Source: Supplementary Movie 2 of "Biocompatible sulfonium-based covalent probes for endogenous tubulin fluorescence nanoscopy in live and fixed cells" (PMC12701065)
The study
The authors make a series of probes for endogenous tubulin. Each joins a taxane ligand (cabazitaxel), a far-red dye (silicon-rhodamine, SiR) and a cleavable sulfonium linker designed to transfer the dye onto tubulin and release the ligand. They test the probes on purified tubulin and in human cells.

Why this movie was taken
It is part of the tests of one probe, 6-SiR-o-C9-CTX, in STED super-resolution microscopy. Live human primary dermal fibroblasts were incubated with 1 µM probe for 2 h, washed three times and imaged in culture medium. There is a single panel and a single grayscale channel: SiR fluorescence (excitation 640 nm, STED depletion 775 nm, emission 660-750 nm), from a probe designed to label tubulin. No other stain is listed. There are 20 frames, one every 25 s; the printed clock, read as min:s, runs from 00:00 to 07:55. Scale bar 20 µm.

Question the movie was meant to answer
What happens to the probe signal and the labelled structures in living cells during repeated STED imaging over several minutes?

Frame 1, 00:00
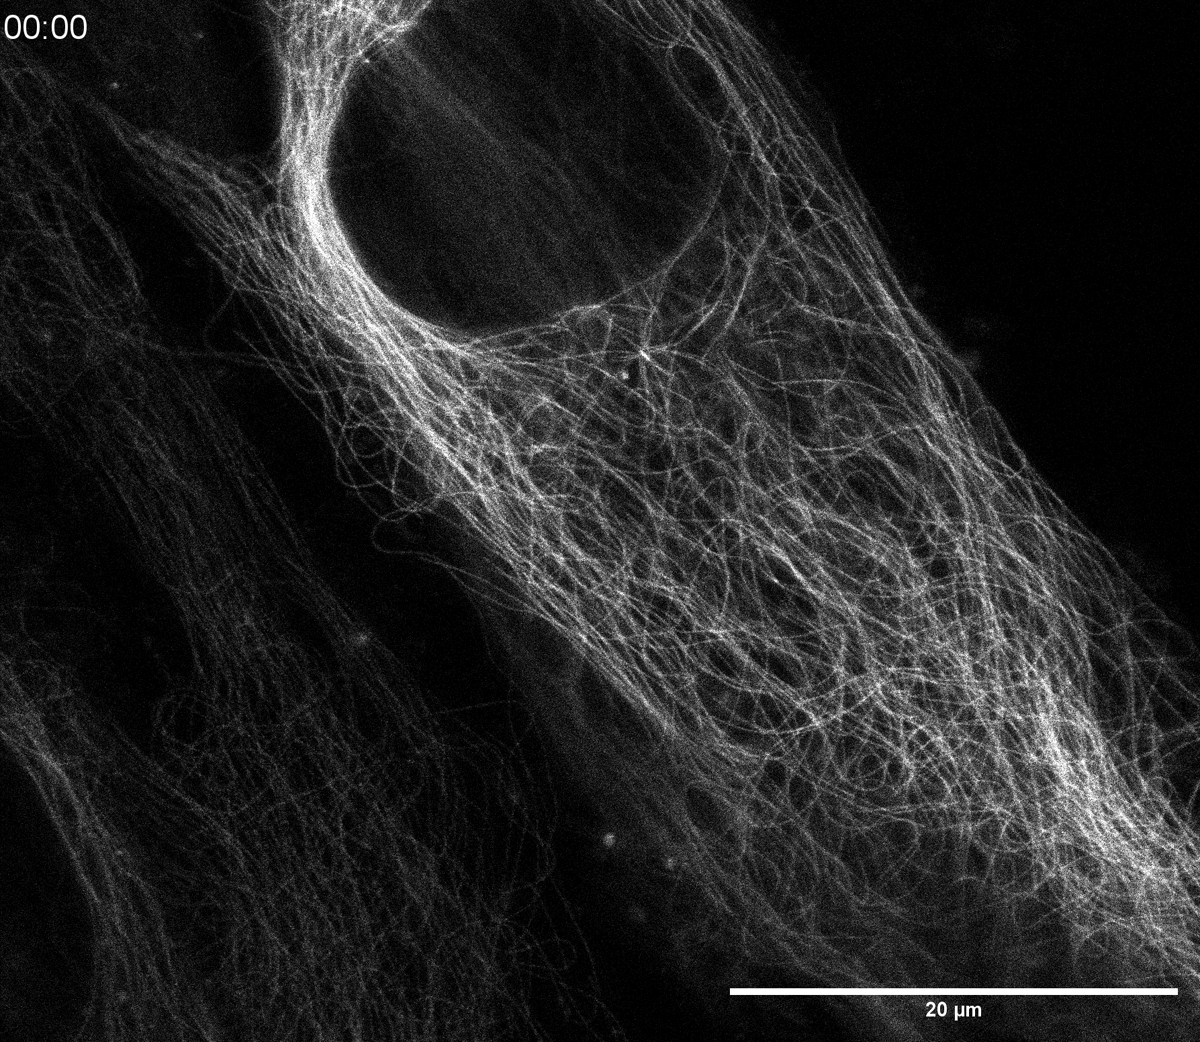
These dermal fibroblasts are supported by microtubules, hollow polymers of αβ-tubulin that normally grow and shrink at their plus ends while motors carry cargo along them and bend them. The probe's taxane binds the β-tubulin pocket facing the microtubule lumen, and its linker is designed to leave SiR on tubulin and let the ligand go. The signal therefore reports labelled tubulin, though this image cannot separate transferred dye from probe still held by its ligand.

At the start the network is intact and well labelled. Individual filaments stand out against a dim cytoplasm, so most of the probe is probably on polymer. Microtubules run along the cell's long axis and crowd into a thick bundle where the nucleus, which excludes them, leaves a narrow strip of cytoplasm. Beyond the nucleus they spread into a mesh with many loops and curls. Motor forces and confinement can buckle microtubules this way, but residual taxane stabilisation could contribute. A bright point just below the nucleus may be the centrosome. Neighbouring cells are fainter, through lower uptake, less tubulin or a different focal height.

Repeated STED scans will now test whether bleaching drains the signal, and whether the microtubules still move, remodel or suffer light damage.

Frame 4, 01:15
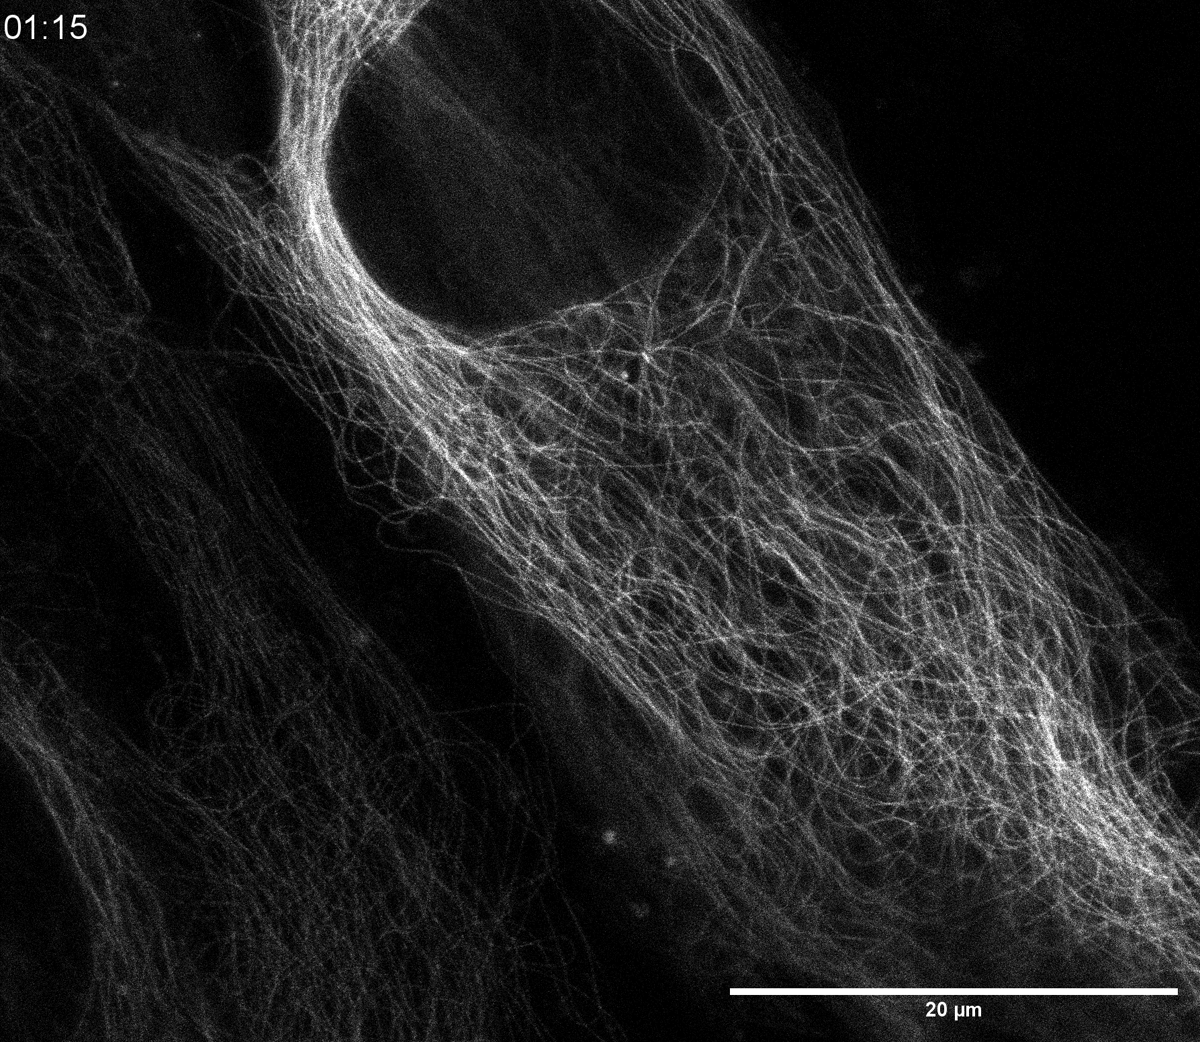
The microtubules are still being bent and pushed around, so the labelled network is mechanically alive after four STED scans. In the mesh beyond the nucleus, curved filaments change shape and crossing pattern from scan to scan, and loops bulging from the cell's flank shift by up to roughly a micrometre. The perinuclear bundle and the nuclear outline barely move, so this is local rearrangement rather than drift of the whole cell. Kinesin and dynein pulling on microtubules probably drive most of it, and loosely held loops yield more than packed bundles. Actomyosin flow may add to it, although in mouse fibroblasts average microtubule curvature hardly changes when actin is disrupted (PMC11697242). Growth and shrinkage cannot be judged, because individual ends are not traceable in this crowd at 25 s spacing.

Several filaments meet at the bright junction just below the nucleus, which stays in place; this modestly favours a centrosome there.

The probe signal has already fallen by about 6-7% in the mesh and the perinuclear bundle alike, as mild bleaching would do, but microtubules show no widespread breakage. Continued motion does not rule out taxane stabilisation, which mainly suppresses end dynamics.

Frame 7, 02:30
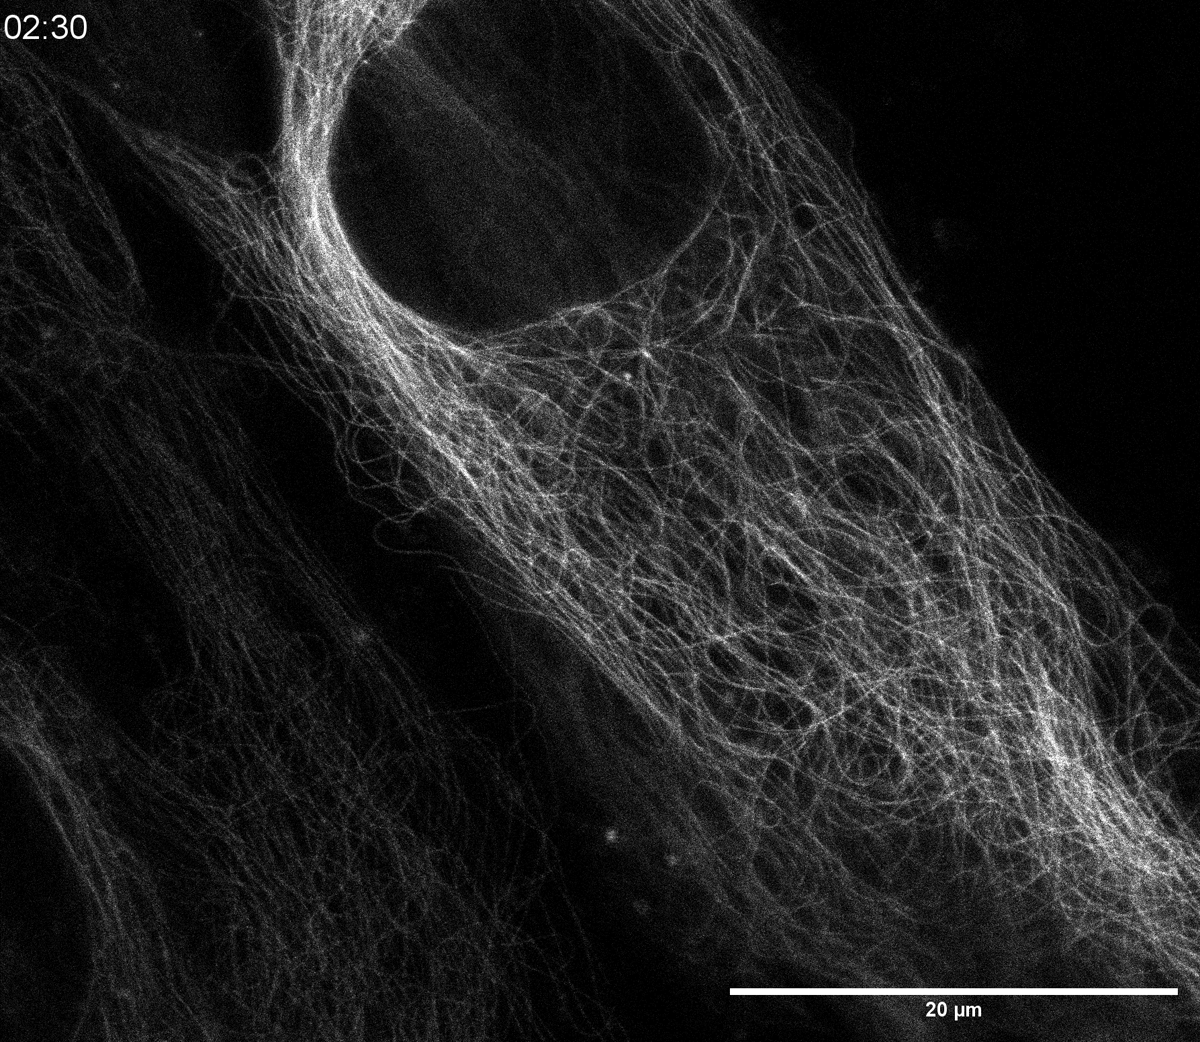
Microtubules along the outer edge of the mesh, on the side away from the neighbouring cells, are being drawn from open hairpins into rounder loops. A hairpin-shaped bend already there at 01:15 changes through intermediate shapes at 01:40 and 02:05 into a nearly closed ring 1.5 to 2 µm across by 02:30. Microtubules have millimetre-scale persistence lengths, so thermal motion alone could not bend them this sharply; forces in the cell must (PMC11697242). Motors probably slide or push filaments held elsewhere along their length, and the slack buckles where few neighbours brace it. Some of the change could instead be filaments shifting into focus. The ring's curvature, roughly 1 per µm, is below the average of about 1.5 per µm at which microtubules broke in other fibroblasts (PMC9719553), so the lack of visible breakage here is not surprising.

Inside the mesh, crossings keep rearranging, while the perinuclear bundle and the bright junction below the nucleus hold their places, so the cell's overall architecture persists.

After seven scans the signal has dropped by about 11%, yet single filaments remain just as resolvable. That fits stably retained dye under mild bleaching, but cannot distinguish covalent transfer from tight taxane binding.

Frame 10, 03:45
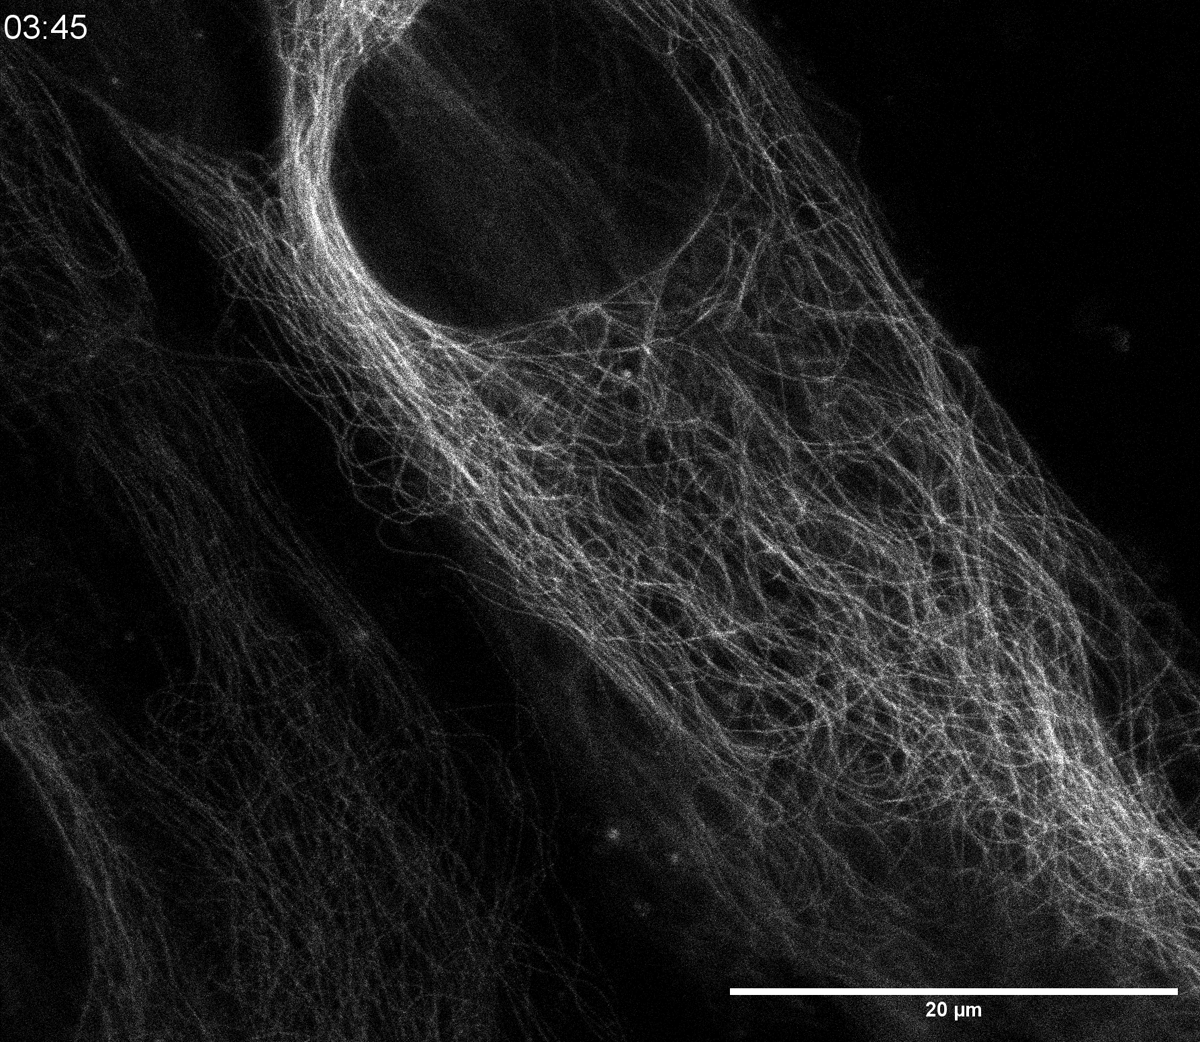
The curled microtubule at the mesh's outer edge is staying curled: the ring that was nearly closed at 02:30 is still there at 03:45, slightly larger at about 2 µm across, fainter, and with its outline split into more than one arc. A buckled microtubule stores elastic energy and would be expected to spring open once its motors detach or its anchor slips, so something must still be holding this one, either continued motor force, an attachment, or the cell margin confining it. The fading is more likely a partial shift out of the thin focal plane than relaxation. On the opposite flank, a hook and the large loops beside it also keep recognisable shapes.

Deeper in the mesh, a tight coil and a short bright bundle stay put while filaments around them shift, probably because dense neighbours and crosslinks brace them. The perinuclear bundle and the bright junction also hold.

After ten scans the signal is down by about 16% in both the mesh and the bundle, but filaments remain continuous and their contrast is unchanged, so STED exposure has bleached some of the dye without stopping the network moving.

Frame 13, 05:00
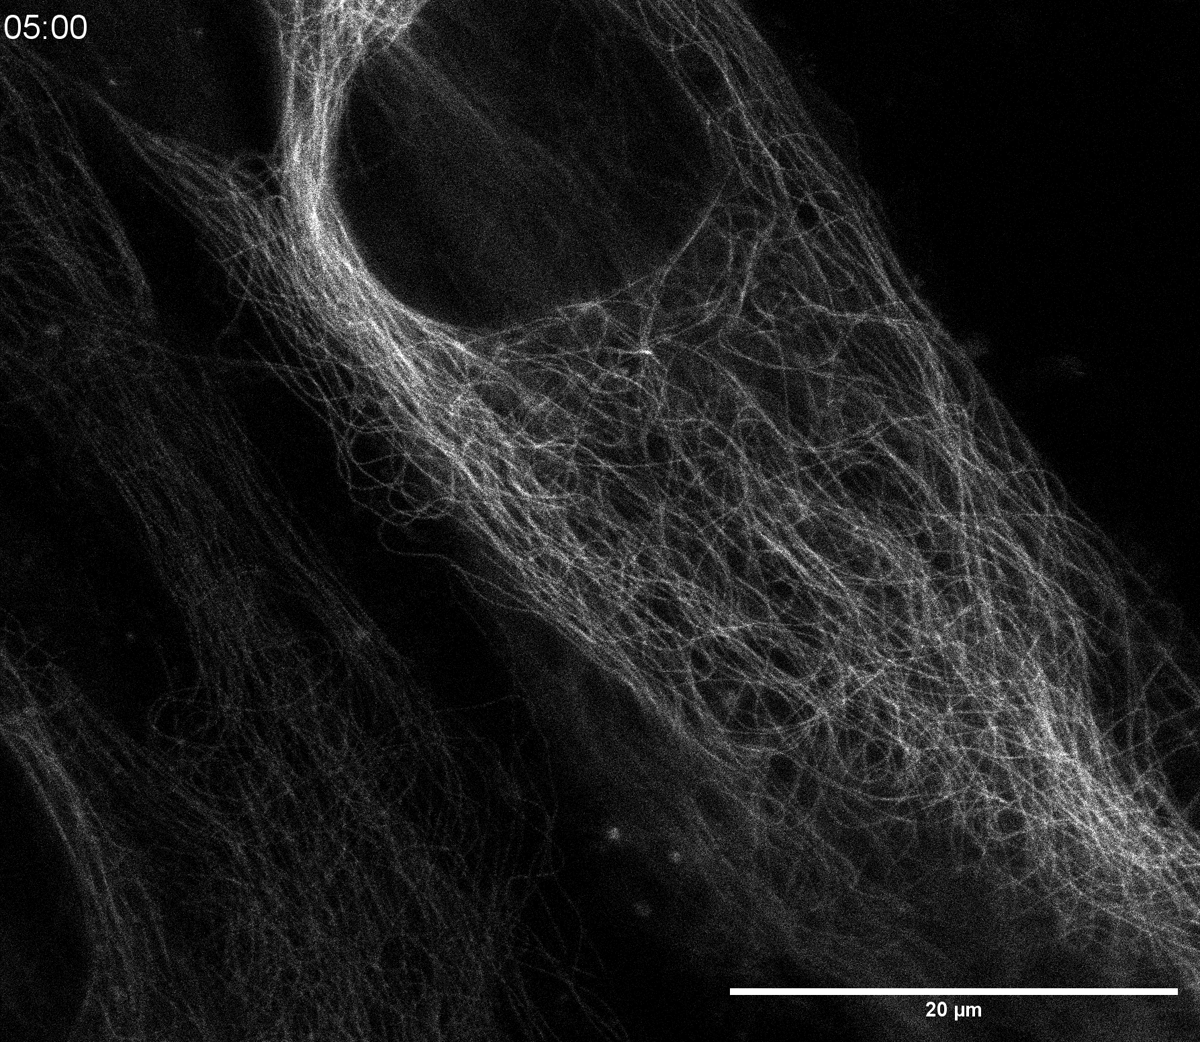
Microtubules keep rearranging, but tightly bent filaments are being held for minutes in two places. Near the mesh's lower edge, a ring about 1 µm across is recognisable in successive scans from 03:45 to 05:00, and the coil beside it stays put while straighter filaments around them change crossings. The larger ring at the outer edge also persists, dim but with a clear outline again at 04:35 and 05:00, although few neighbours surround it. Crosslinks or entanglement may trap the curves in the mesh, but the outer ring shows that crowding is not essential; sustained motor force or attachment to the cell margin could hold it. On the flank away from the neighbouring cells, some arcs now bow further outward, consistent with continued motor pushing.

Below the nucleus, the bright junction stays in place, but a separate spot about 1.3 µm away, still visible at 04:35, fades by 05:00. It may be a vesicle holding dye or a centriole leaving focus; without a centrosome marker, neither can be confirmed.

After 13 scans the signal has fallen by about a fifth, while single microtubules remain resolvable with no widespread breakage or depolymerisation.

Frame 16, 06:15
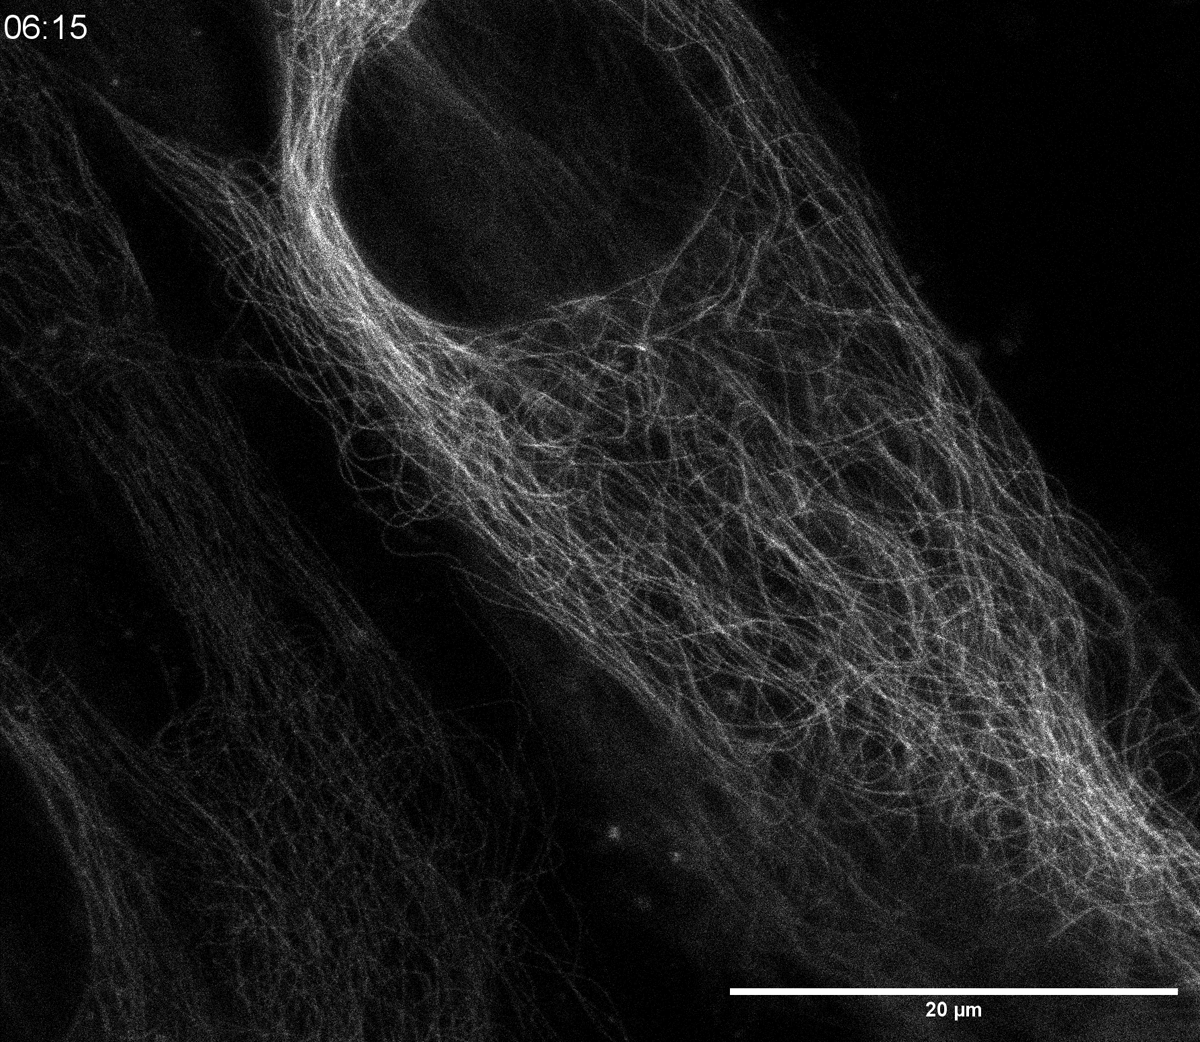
The microtubule array of a faint neighbouring cell has begun to pull back from the gap between cells. The bundle of curved filaments along its margin held its position until 05:00, then moves inward by about 1.3 µm by 06:15 as its rounded loop flattens into a pointed lobe. A thin labelled strand just outside stays where it was, so this is real retreat rather than stage drift. The cell edge is probably retracting, by loss of adhesion or actomyosin contraction, and carrying its microtubules with it; the membrane is unlabelled, so inward transport of the filaments alone is possible. Light stress could contribute.

In the bright cell, a nearly closed ring about 1.8 µm across stands out beside the dense distal bundle at 06:15. It was absent at 05:50, so it formed or came into focus within one 25 s interval; the smaller curl next to it was already there at 05:00. Motors sliding filament into the sparsely filled margin could bend it this fast. The 1 µm ring and its neighbouring coil in the lower mesh persist, and the perinuclear bundle and bright junction stay in place.

After 16 scans the signal is down by roughly a quarter, but individual microtubules remain continuous and resolvable, so the retained dye still reports fresh deformation.

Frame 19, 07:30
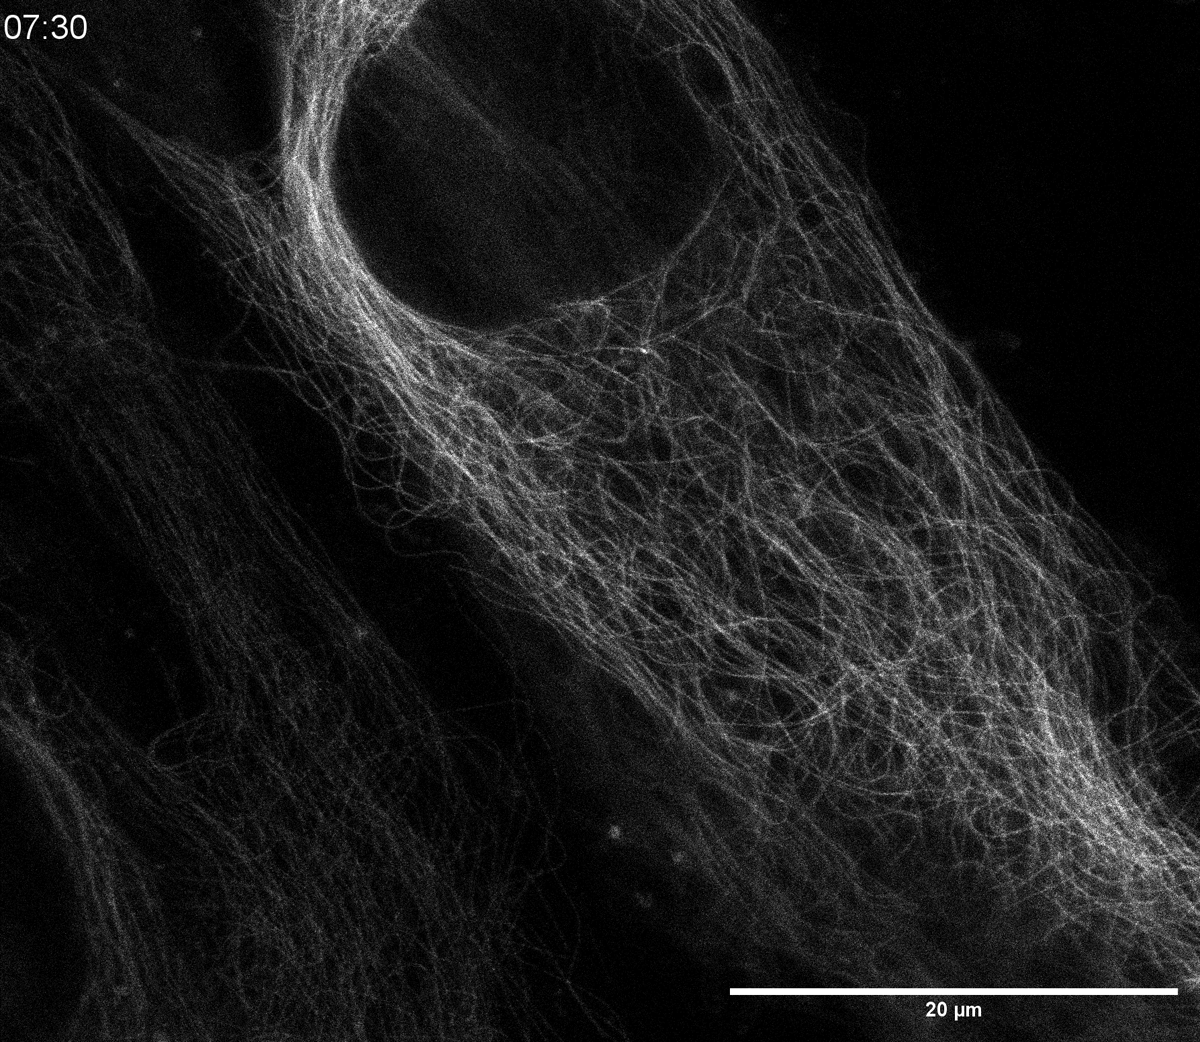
The neighbouring cell's microtubule margin keeps retreating: by 07:30 it lies nearly 2 µm inside its 05:00 position, and its once round loop is squeezed into a long, pointed lobe against the next cell. Contraction or loss of adhesion in that cell remains the likeliest cause, and light stress cannot be excluded because every cell here is being scanned.

In the bright cell, the ring beside the distal bundle is short-lived. It shrinks and distorts by 06:40, and by 07:05 a sharply angled filament lies where it was, so stored bending energy has probably been released, though another filament moving into focus could look the same. In the lower mesh, the 1 µm ring and its coil no longer read as separate by 06:40: filaments there outline one oval about 2.7 µm long, which is still present at 07:30. Crowding therefore slows changes of curvature without freezing them. The large oval gap framed by filaments beside the nucleus keeps the form it has had since the first scan, and the perinuclear bundle and bright junction stay put.

After 19 scans the signal is down by about 27%, with filaments continuous and resolvable. Enough dye is retained to follow a moving network, though this neither proves covalent transfer nor shows that end dynamics are normal.

